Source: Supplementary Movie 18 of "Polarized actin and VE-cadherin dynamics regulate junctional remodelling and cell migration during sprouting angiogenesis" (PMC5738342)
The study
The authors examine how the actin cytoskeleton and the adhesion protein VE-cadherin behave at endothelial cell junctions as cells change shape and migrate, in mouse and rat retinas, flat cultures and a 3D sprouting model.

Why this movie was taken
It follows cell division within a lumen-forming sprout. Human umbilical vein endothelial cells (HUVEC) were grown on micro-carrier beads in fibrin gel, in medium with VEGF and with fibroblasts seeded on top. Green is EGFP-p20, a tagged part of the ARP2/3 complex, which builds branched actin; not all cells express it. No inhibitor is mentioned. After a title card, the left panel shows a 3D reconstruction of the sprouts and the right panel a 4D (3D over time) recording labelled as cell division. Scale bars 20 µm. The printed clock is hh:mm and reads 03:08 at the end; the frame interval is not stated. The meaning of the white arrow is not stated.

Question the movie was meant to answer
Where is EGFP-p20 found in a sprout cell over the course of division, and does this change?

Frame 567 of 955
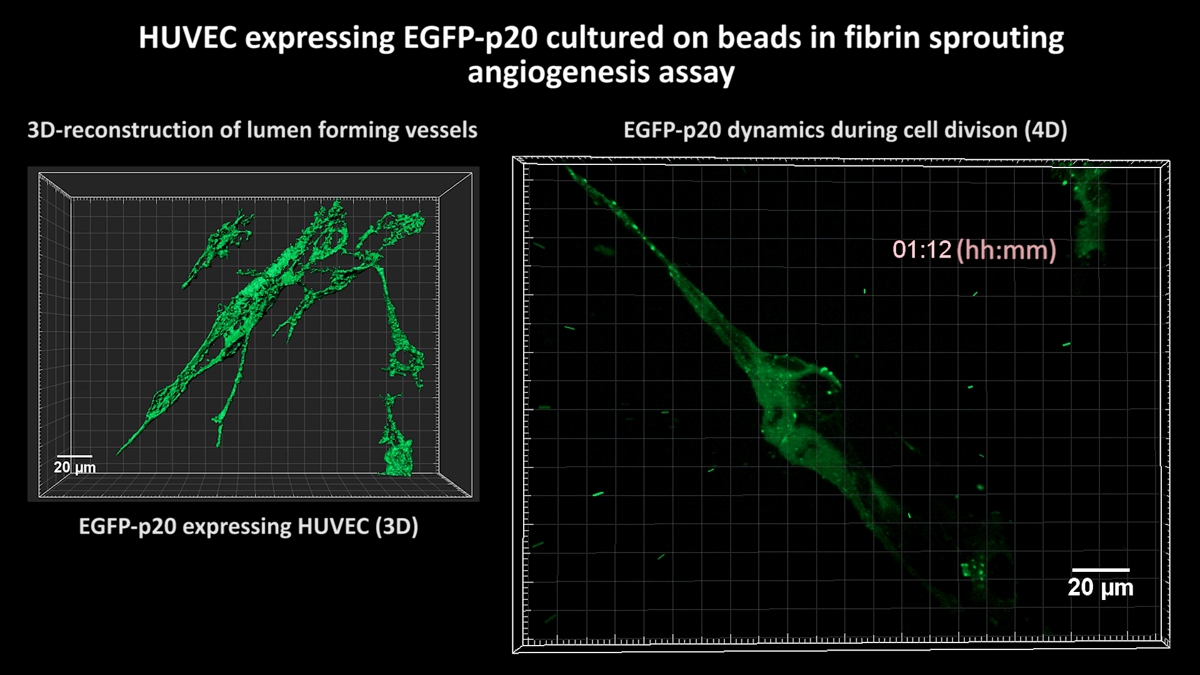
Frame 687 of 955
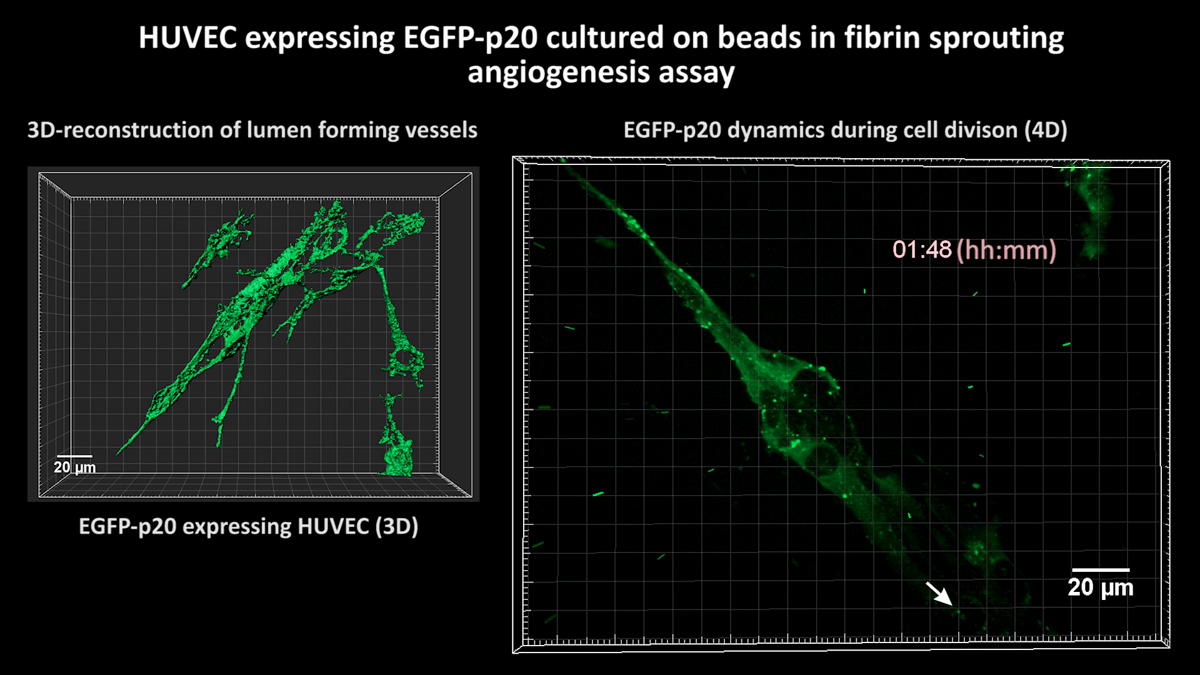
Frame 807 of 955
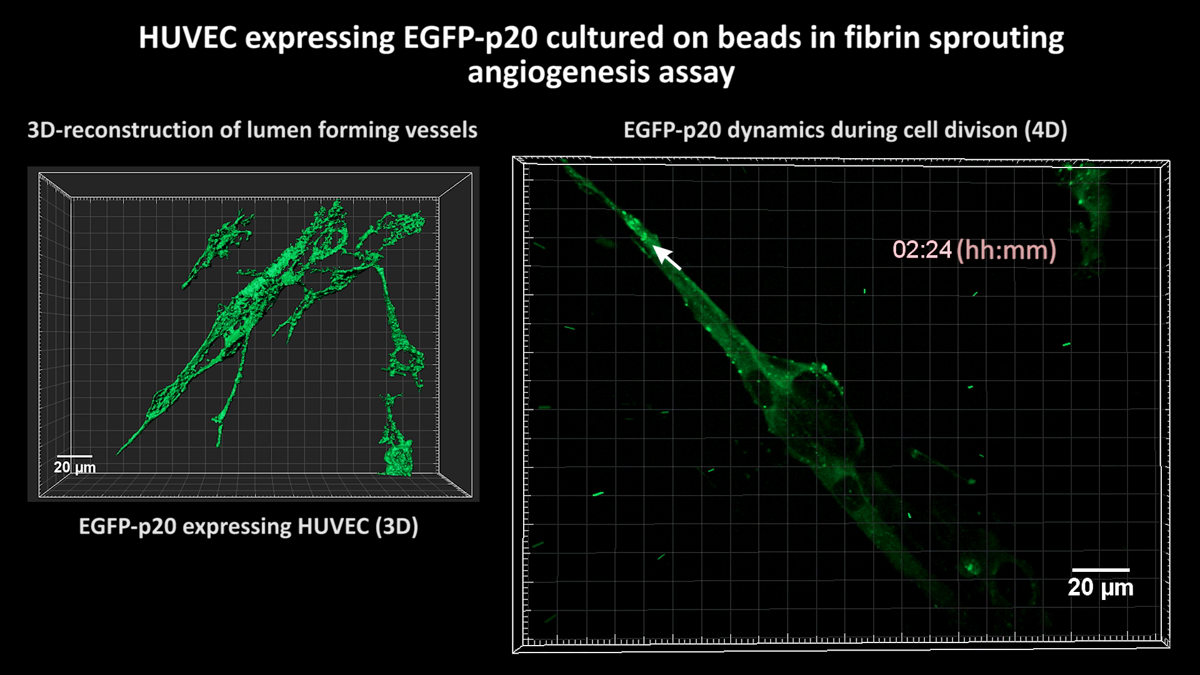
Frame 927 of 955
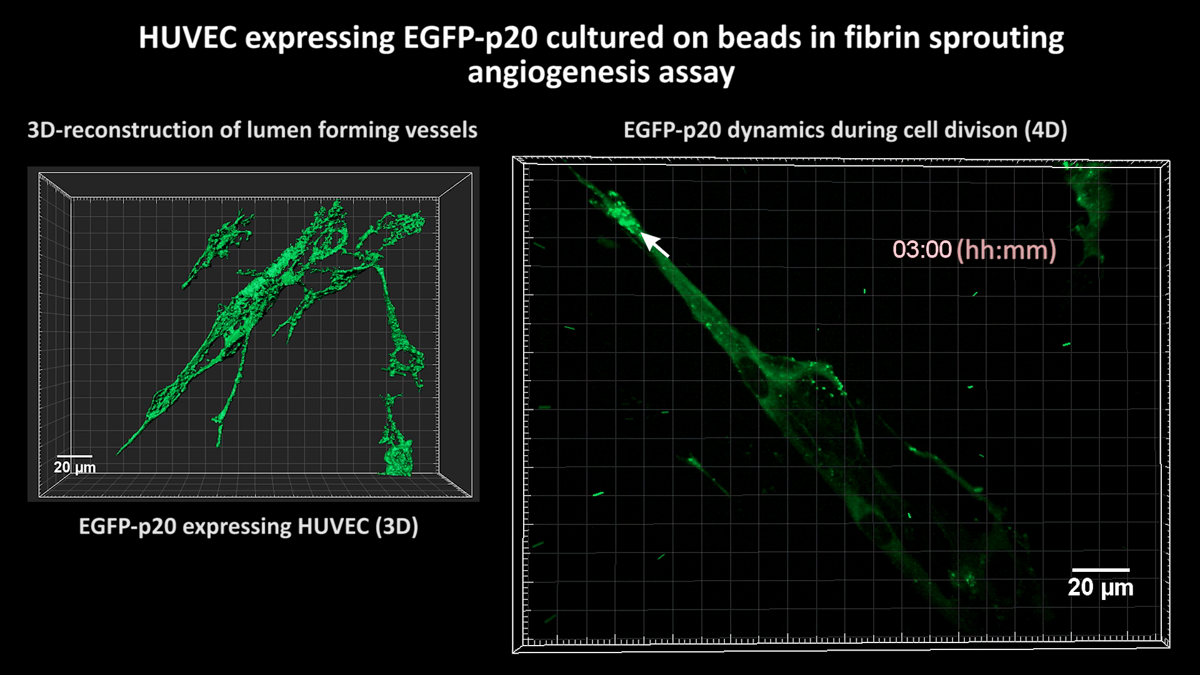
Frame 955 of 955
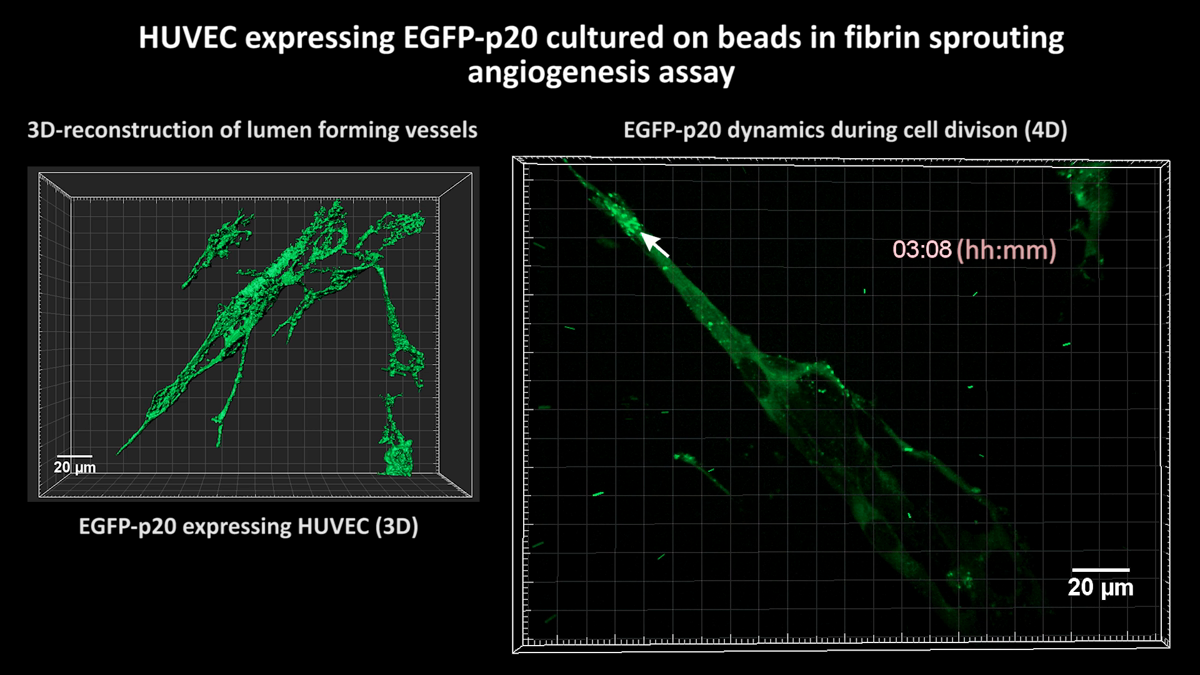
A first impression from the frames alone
The daughters respread one after the other, and the later front becomes the dominant EGFP-p20 site. Seen: spots move outward by about 9 µm beyond one daughter at 01:30 to 01:48. An enriched front appears toward the other end only from about 02:09, advances, and remains as a dense cluster to 03:08. The first daughter's nuclear exclusion also becomes distinct earlier. Inference: sister cells in one sprout may leave mitosis with unequal timing or polarity, set by position, inherited process or cell size. Loss at the interface overlaps with gain at the later front, so competition for a limited ARP2/3 pool is possible but not shown. A neighbour overlapping the later front is an alternative.

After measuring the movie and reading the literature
Daughters regrow together; only far ends differ
In the one sprout-cell division filmed, both daughters refill the mother's former arms at about the same pace and gather branched-actin machinery at their far ends, as the paper reports; only those far ends light up at different times, and overlapping neighbours leave that difference open.

The claim needs three tests: repeat divisions, a membrane label to assign the fronts, and a way to follow p20 from the interface. None can be run: there is 1 division, 1 colour, and no second division in the 2 further movies opened. A fourth test, comparing both arms by one measure, could be run and came out largely against the claim.

An elongated endothelial cell in a lumen-forming sprout divides. The first reader saw its daughters respread one after the other, with the later front dominant. The events pointed to are there. Spots flare at the baseward end at about 85-105 min and fade; a compact p20 cluster appears in the tipward process at about 02:07-02:11 and persists. The late rise is not gain or bleaching, because background is flat and a neighbour fades.

The order, however, does not hold along the arms. At matched distances from the division plane, half recovery is 81 v 87, 90 v 93 and 102 v 102 min (tipward v baseward); one inner window, crossed by a moving cell body, favours baseward (93 v 63). The tipward arm is broadening by 81-87 min and its front moves out at about 0.6 µm/min, so the cluster at 02:09 is a later stage of a front already under way. The difference survives only at the far ends: 87-90 min baseward, 141-165 min tipward. There, a faint neighbour lies beside the baseward spots and the tip cell's process overlaps the tipward front.

Dominance is mostly inherited. The tipward region was about 4 times brighter before division and is 4.7 times brighter at the end. Fold gains vary with window and baseline and do not consistently favour it. Nuclear exclusion is not earlier in the first daughter; the measure goes the other way at 7 of 7 time points, although condensed chromatin confounds it.

The simplest reading, at about 75%, is that both daughters refill the mother's arms and regain intermittent polar p20, which she already showed at her tipward end. Why the far tipward cluster comes later is untested. Footprint respreading (PMC7614879) and shape-retaining division of elongated endothelial cells (PMC7619237) are known.

The source paper already states that daughters accumulate p20 at poles opposite the division plane, and Fig. 9b appears to show this very front as a large junctional lamellipodium at the tip cell/stalk cell border. Fig. 10 adds only the general scheme. What is left as new is a far-end timing difference in one division. Sister asymmetry and competition for ARP2/3 remain untested.

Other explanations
1) Sisters leave mitosis with unequal timing or polarity set by position. Needs many divisions with membrane labels: cannot be run. For: distal ends 87-90 v 141-165 min. Against: 1 division, matched inner arms refill together, nuclear measure does not agree. About 8%.
2) The late tipward brightness comes partly or mainly from the overlapping tip cell. Needs a membrane label or the raw z-stack: cannot be run. For: the tip cell's p20-positive process shares the track. Against: the broad front moves out from the daughter and Fig. 9b outlines the daughter up to it. About 15% as main source.
3) The baseward spots belong to a faint neighbour over the arm's end. Same missing test. For: at 01:38-01:48 they sit ahead of the dim arm beside another faint cell. About 25%; it would remove the order.
4) Competition for a limited ARP2/3 pool. Needs photoconversion or total p20 per cell: cannot be run. The interface box falls 36 to 13 between about 95 and 167 min, but the cells also move out of the box and most front gain comes after 145 min. Under 5%.
5) Gain, bleaching or arrow artefact: excluded for the late front.

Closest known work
PMC5738342 (source, opened): same event, poles and probe; the order is not stated.
PMC7619237 (opened, passages), nearest outside paper: elongated tip endothelial cells keep interphase shape in mitosis, also human ECs in 3D; interphase shape sets daughter size asymmetry and leader-follower state. Same: elongated EC dividing without losing its arms. Differs: no p20 or respreading order in the passages read.
PMC7614879 (opened, passages): daughters respread along retraction fibres into the mother's footprint; asymmetric sister respreading in 37% of Ras-V12 divisions, rare in controls. Differs: epithelial, no ARP2/3 in the passages read.
PMC4610218 (opened, passages): zebrafish sprout EC divisions; tip filopodia little changed in mitosis; no sister order in the passages read.
PMC6119192 (search abstract only, not opened): junction-based lamellipodia in vivo, not division.
Left as new: only that, in 1 division, the far baseward pole lit up before the far tipward pole.

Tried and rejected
A 15-20 min baseward lead, taken from two different measures, was dropped after the matched test. Equal fold gain at both ends was dropped because it depends on window and baseline. Threshold front trackers jumped between tip-cell process, grid and arrow. An early kymograph used a wrong scale, replaced by the 10 µm grid. In a check one tipward window (72-80 µm) is hidden by the arrow, the 64-72 and 80-88 µm tipward windows are partly masked, and the baseward 72-80 µm window gave an unusable time. Searches for a report of asynchronous sister p20 fronts found none.

